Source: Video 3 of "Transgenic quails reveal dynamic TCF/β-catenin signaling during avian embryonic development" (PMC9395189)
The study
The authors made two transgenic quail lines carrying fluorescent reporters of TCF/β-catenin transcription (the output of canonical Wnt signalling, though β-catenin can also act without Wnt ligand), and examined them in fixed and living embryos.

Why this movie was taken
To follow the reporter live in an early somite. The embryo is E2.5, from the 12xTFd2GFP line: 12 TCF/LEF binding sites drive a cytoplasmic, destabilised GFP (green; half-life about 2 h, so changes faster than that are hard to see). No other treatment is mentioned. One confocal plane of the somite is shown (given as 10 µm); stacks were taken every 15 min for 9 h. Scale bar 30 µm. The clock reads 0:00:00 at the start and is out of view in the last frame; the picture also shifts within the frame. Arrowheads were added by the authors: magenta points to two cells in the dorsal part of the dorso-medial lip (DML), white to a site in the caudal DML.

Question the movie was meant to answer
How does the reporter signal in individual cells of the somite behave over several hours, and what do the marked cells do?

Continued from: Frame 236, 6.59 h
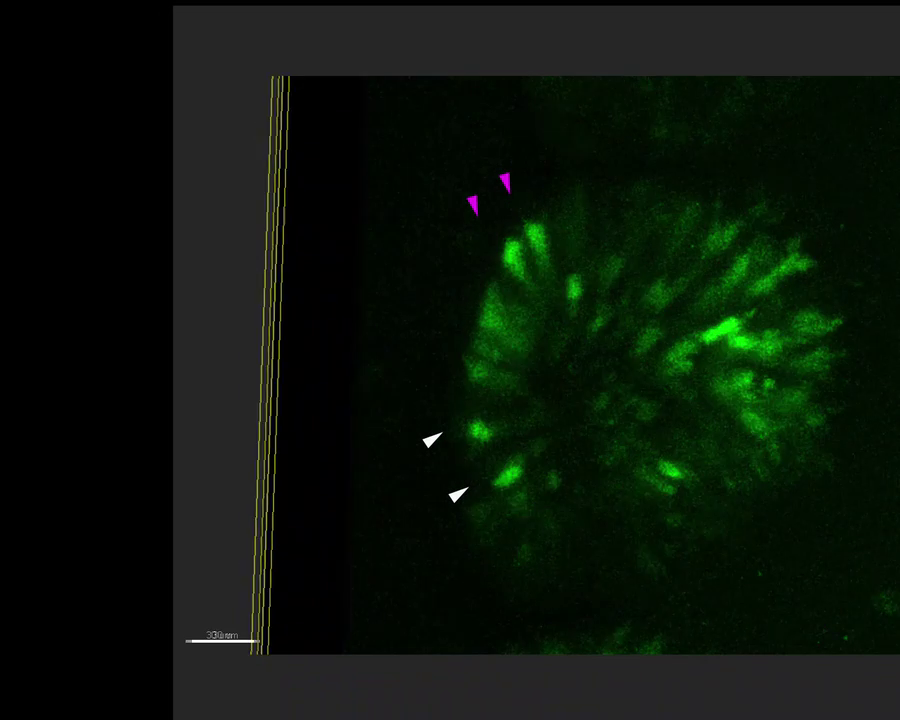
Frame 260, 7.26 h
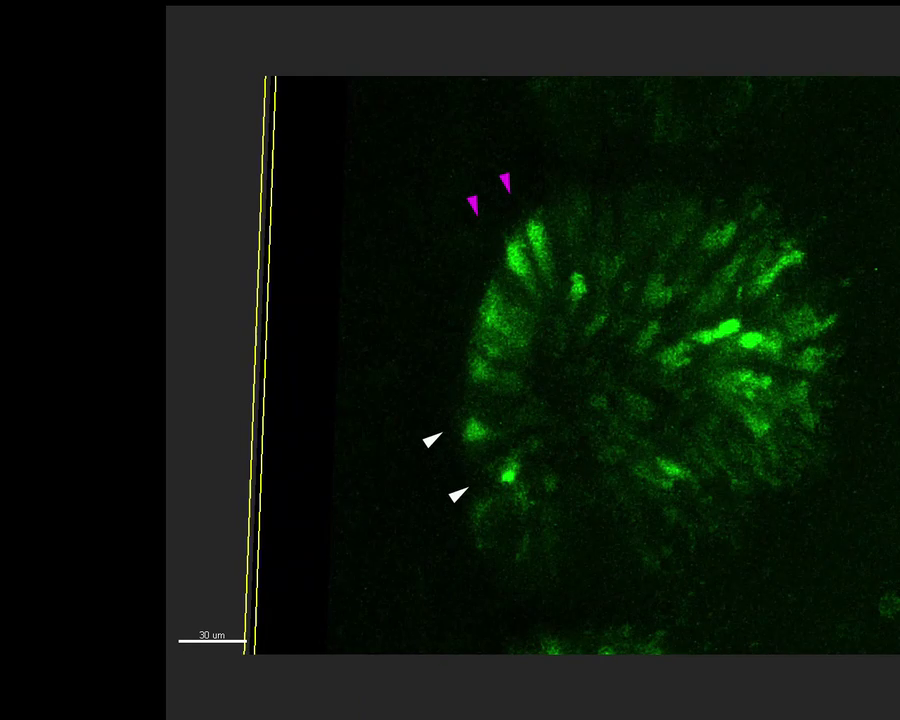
The two magenta-marked DML cells keep their stronger TCF/β-catenin output while changing shape: their club-shaped bodies lengthen into spindles tapering toward the apical centre, yet stay about as bright. Basal crowding of cytoplasm therefore explains the earlier gain less well, and sustained transcription remains plausible, though a 2 h half-life would also preserve much of the GFP over 40 minutes.

In the caudal DML, the two cells diverge. One broadens against the medial border into a wedge, while the other contracts quickly into a small, intense body with a dimmer lobe on its inner side. GFP concentrated into less volume is likelier than a transcriptional burst. At roughly 6 µm the body looks small for a mitotic cell; shrinkage or a partial section through the cell could explain it.

Laterally, the second bright body rounds up and separates from the brightest cell's basal end. Division is possible, but I see no mitotic figure, and a neighbour pulling away would look similar.

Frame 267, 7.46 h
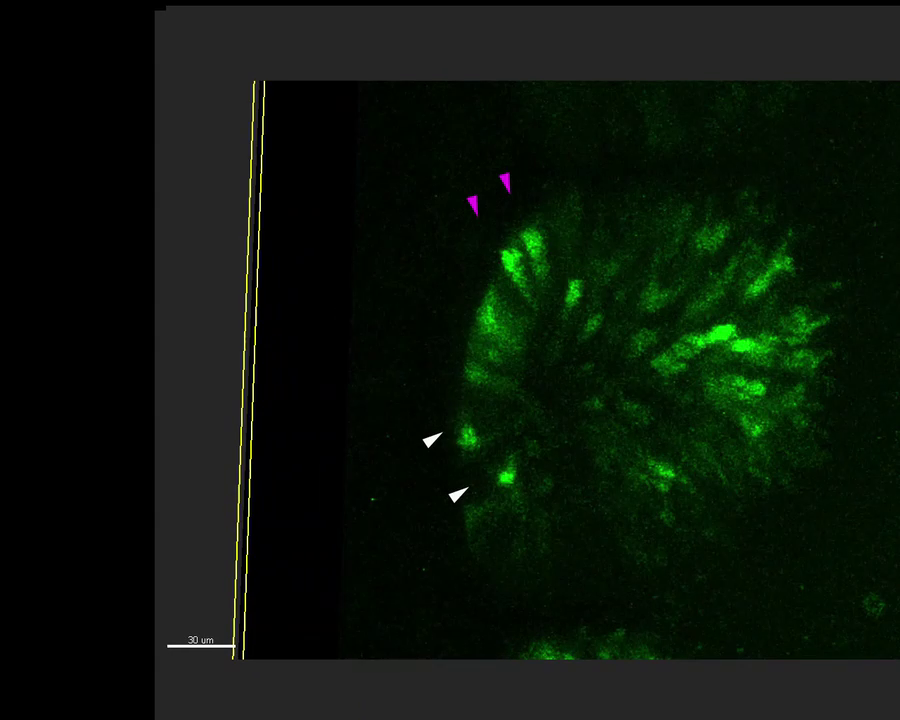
The somite holds its uneven TCF/β-catenin output through this single 15-minute step, while a few cells change shape. Laterally, the body that had rounded up beside the brightest cell flattens and lies against it again. This transient rounding, with no split of that body into two, weakens the division I raised at 7.26 h; two neighbours sliding along each other, or shifting through the plane, explain it as well.

In the caudal DML, the wedge-shaped cell shrinks to a compact body at the medial border. Its partner keeps its small, intense body and dimmer inner lobe, only slightly less bright. Because it neither breaks up nor disappears, there is no sign yet that it is dying; it may be a contracted cell or a partial section through one. The two stay about 25 µm apart.

The magenta-marked DML cells remain strong, with most GFP toward their basal ends and tapering apical processes. Sustained transcription remains plausible, but 15 minutes is too short to test it.

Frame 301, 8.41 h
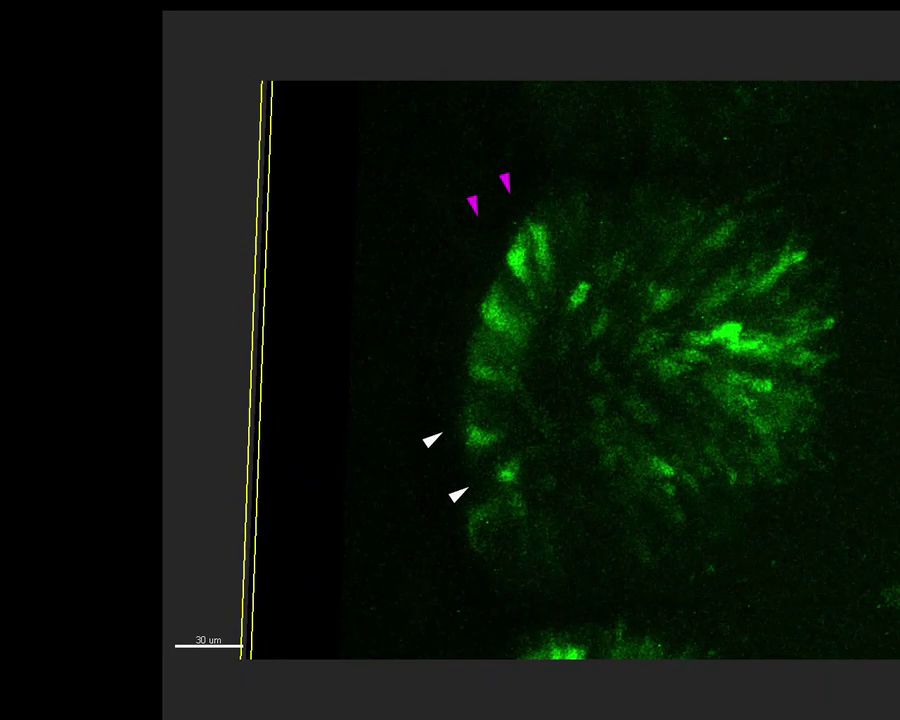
The two magenta-marked DML cells keep strong TCF/β-catenin output while they lengthen, which strengthens the case for sustained transcription, most clearly in the more medial one. Almost two hours after they first shone strongly, that cell is at least as bright, whereas without new synthesis roughly half its GFP should remain. The less medial cell is now a slender spindle and has slipped by about a fifth, still less than decay alone predicts over that time; its partner keeps a broader basal body. A change in how much of each cell lies in the plane could mask some decay or cause the slip.

In the caudal DML, the cell at the medial border stretches toward the apical side, from a compact body into a wedge. Its small, intense partner dims over about half an hour but persists. That is faster than shutdown of transcription alone would allow, so spreading of its cytoplasm or movement through the section probably contributes; I see no fragmentation to suggest death.

Laterally, the brightest cell's apical arm fades while its body persists against its neighbour, and a more dorsal cell thins toward its basal end. No division is evident, and the epithelium stays radial.

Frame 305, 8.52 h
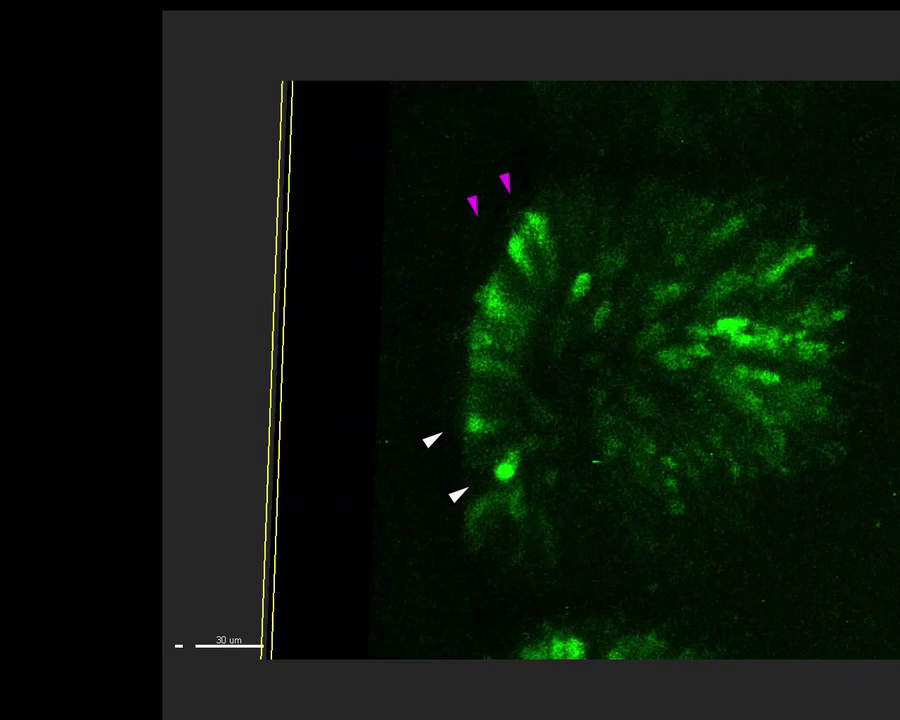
The smaller of the two caudal DML cells abruptly gathers its reporter into a smooth, round, intense body roughly 9 µm across, while a dimmer process still extends from it toward the apical side. A doubling of GFP within one 15-minute step is too fast for this reporter's transcription to be a likely cause, so cytoplasm rounding up or the cell body re-entering the plane explains it better. The dimming noted at 8.41 h was therefore not simple loss of its GFP. Rounding could precede mitosis or death, but I see neither a cleavage furrow nor fragments, and the cell lies short of the apical centre where division would be expected.

Its partner shortens again from a wedge to a compact body at the medial border. In the dorsal DML, the less medial magenta-marked cell concentrates signal basally while its companion slims; both stay strong, consistent with sustained TCF/β-catenin output. The lateral border moves outward by about 5 µm, so tissue shift probably contributes to these changes.

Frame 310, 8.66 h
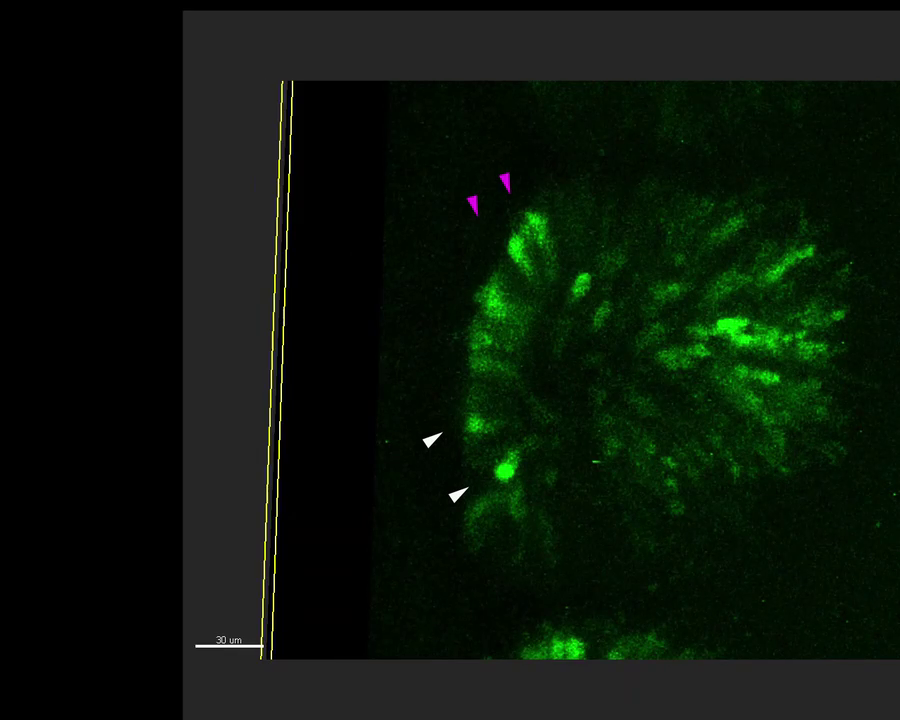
The somite shows no visible change here. Every reporter-positive cell keeps the same shape, place and brightness, down to the fine grain of the signal. Because the interval of about 8 minutes is shorter than the 15-minute sampling, this is almost certainly the same recorded time point held on screen. It therefore says nothing new about whether TCF/β-catenin output is stable.

The outcome for the rounded caudal DML cell stays open: its intense body and dimmer apical process are unchanged, so neither mitosis nor death gains support, and its apparent persistence should not count against either. The two magenta-marked DML cells still carry the strong signal that has outlasted simple decay of a reporter with a 2 h half-life. Sustained transcription in them remains the best reading, resting on the earlier hours rather than on this interval.

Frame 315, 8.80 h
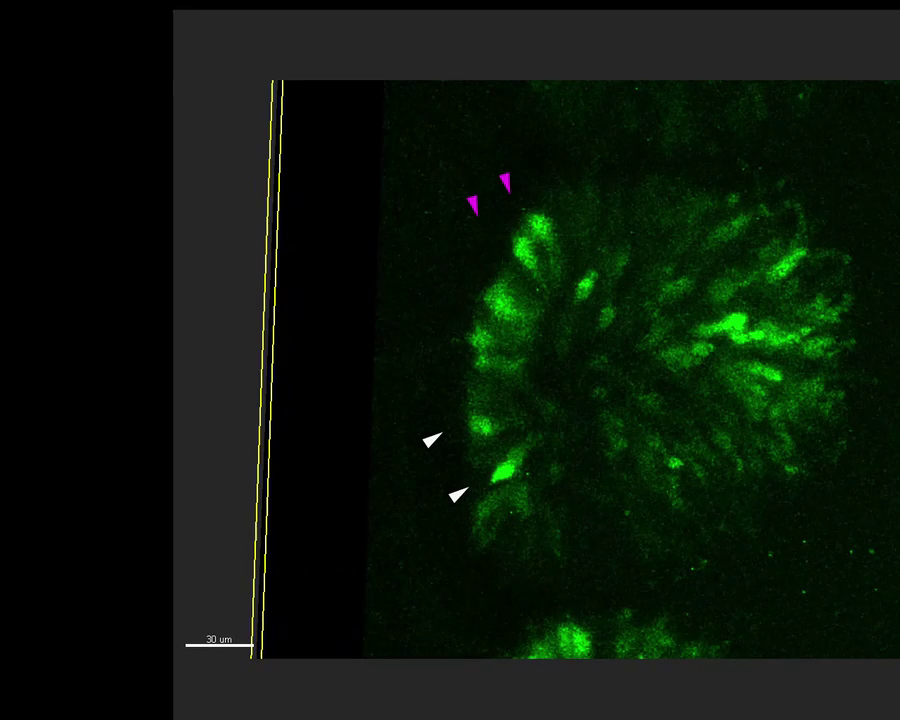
The rounded caudal DML cell re-extends within one 15-minute step. Its smooth, round body becomes an angular spindle about 11 µm long, with a pointed basal end toward the medial border and a tapering process toward the apical side. It stays intense and neither pairs nor fragments, so the mitosis or death I raised at 8.52 h now looks unlikely. A post-mitotic, still unpaired daughter cannot be excluded, but transient contraction, or a different part of the cell entering the plane, fits better. Because the signal persists through the reshaping, TCF/β-catenin output need not have changed. Its partner stays compact at the medial border.

The magenta-marked DML cells keep strong reporter as short, rounder basal bodies, consistent with sustained transcription though too brief an interval to test it.

Laterally, spindles sharpen, thin processes appear near the dorsolateral border and the border moves outward by a few micrometres. So many cells changing together suggests tissue shifting through the plane rather than induction.

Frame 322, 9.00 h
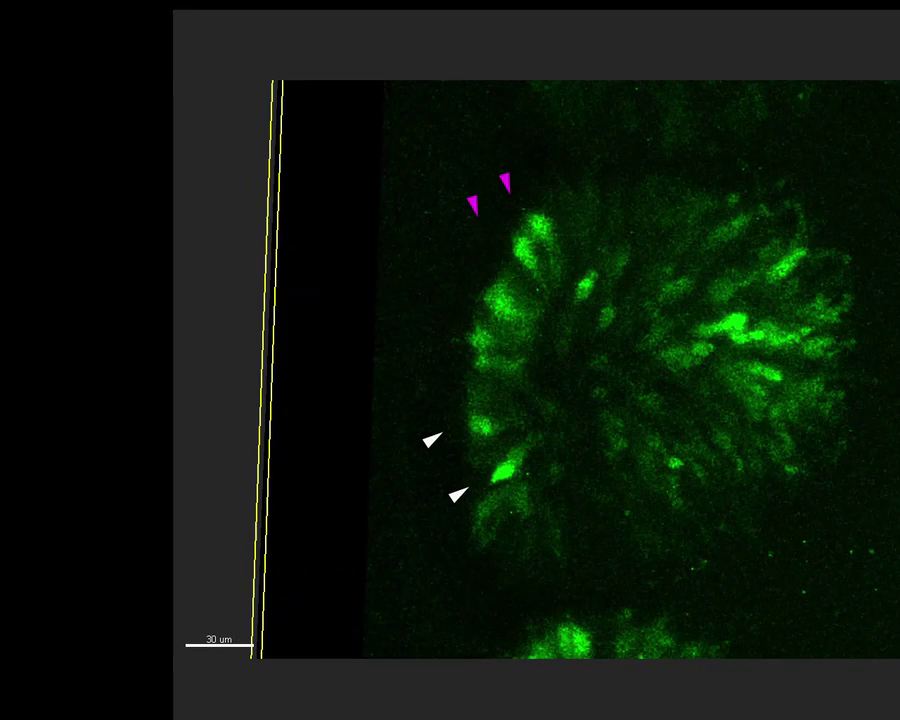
The somite shows no visible change over these last 12 minutes: every reporter-positive cell keeps its shape, place and brightness down to the fine grain of the signal, so this is almost certainly the final recorded time point held on screen. It cannot count as evidence that TCF/β-catenin output is stable, or that the re-extended caudal DML cell has settled.

The system therefore ends as an epithelium that is still radial, with strong and weak responders side by side. The two magenta-marked DML cells, moderate at the start, end among the strongest, even though the somite as a whole is no brighter than it began. About two hours at that level before this hold make sustained transcription the best reading. The two caudal DML cells end apart and unequal, one intense spindle and one compact, dimmer body at the medial border. They are probably daughters of the single early cell, which rounded, moved inward, swelled and was replaced by two bodies, though without a chromosome or membrane marker division is not proven. Their quick brightness swings fit reshaping or movement through the plane better than transcriptional switching.

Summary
In a young somite, β-catenin joins TCF/LEF on DNA and drives transcription, which this line reports as destabilised GFP. This movie cannot identify the input; in chick DML, Wnt ligand supports weak activity, while NOTCH and β-catenin released from junctions drive the strong activity tied to myogenesis (PMC4917337). From 0 to 9 h the somite stayed a radial epithelium in which strong and weak responders lay side by side. In the caudal DML, one very bright cell or tight group rounded, dimmed and moved inward by 1.79 h, swelled by 2.13 h and was replaced by two dimmer bodies by about 2.3 h, most simply a division. The two stayed separate, brightened again by about 3.6 h, lay near the medial border by 4.60 h, and repeatedly rounded and re-extended until 8.80 h. The magenta-marked dorsal DML cells began moderate; the less medial one faded to a faint strand between about 2.2 and 3.4 h. The more medial one rose from 3.8 h, and both were strong by 6.59 h and to the end. Laterally, bright cells reshaped throughout. Changes faster than the 2 h GFP half-life, and shifts of the somite borders, point to cell reshaping and tissue shift rather than transcriptional switching.

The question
The movie answers it partly. Reporter signal differs between cells and follows no common time course. The magenta-marked cells go from moderate at 0 h, when about a dozen other places in the somite shone brighter, to among the brightest from 6.59 to 9.00 h, while mean signal across the somite dips and never exceeds its start. This favours increased and sustained transcription, although one plane cannot measure whole-cell GFP and the faint phase of the less medial cell leaves its identity less certain. The caudal DML signal becomes two bodies (2.13 to 2.30 h), which the authors then mark separately; they persist apart to 9.00 h and keep reporter as their brightness fluctuates. Division with inherited GFP is likely, given the rounding, inward shift and near-equal halves, but without a chromosome or membrane marker adjoining cells that separated cannot be excluded. Identity across 15-minute gaps is inferred, and differentiation was not assessed.

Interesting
1. The magenta-marked neighbours strengthen together by about 6.6 h, while a nearby round cell, already bright, does not. They might share a local signal, such as NOTCH activation by neural crest, or a lineage. Confidence is moderate for the rise, low for the cause. Whole-cell GFP measured against a constitutive nuclear marker, with clonal labelling and separate Wnt and NOTCH inhibition, would test this.

2. The smaller caudal DML cell rounds and brightens within 15 minutes (8.52 h), then re-extends (8.80 h) without visible division or fragments. This may be contraction or nuclear movement, but a shift through the plane is possible. Confidence is low. Membrane and histone labels imaged in 3D every 1–2 minutes would decide.

3. The caudal-central region loses about a third of its mean signal, mostly after about 4.6 h, while reporter in the medial wall, after an early dip, persists and lies mainly in bodies near the basal border. Output could be becoming regional as the dermomyotome forms, or the plane may have drifted. Confidence is moderate for the dimming, low for the cause. Full-volume registration, with PAX7 and MYF5 staining afterwards, would distinguish these.

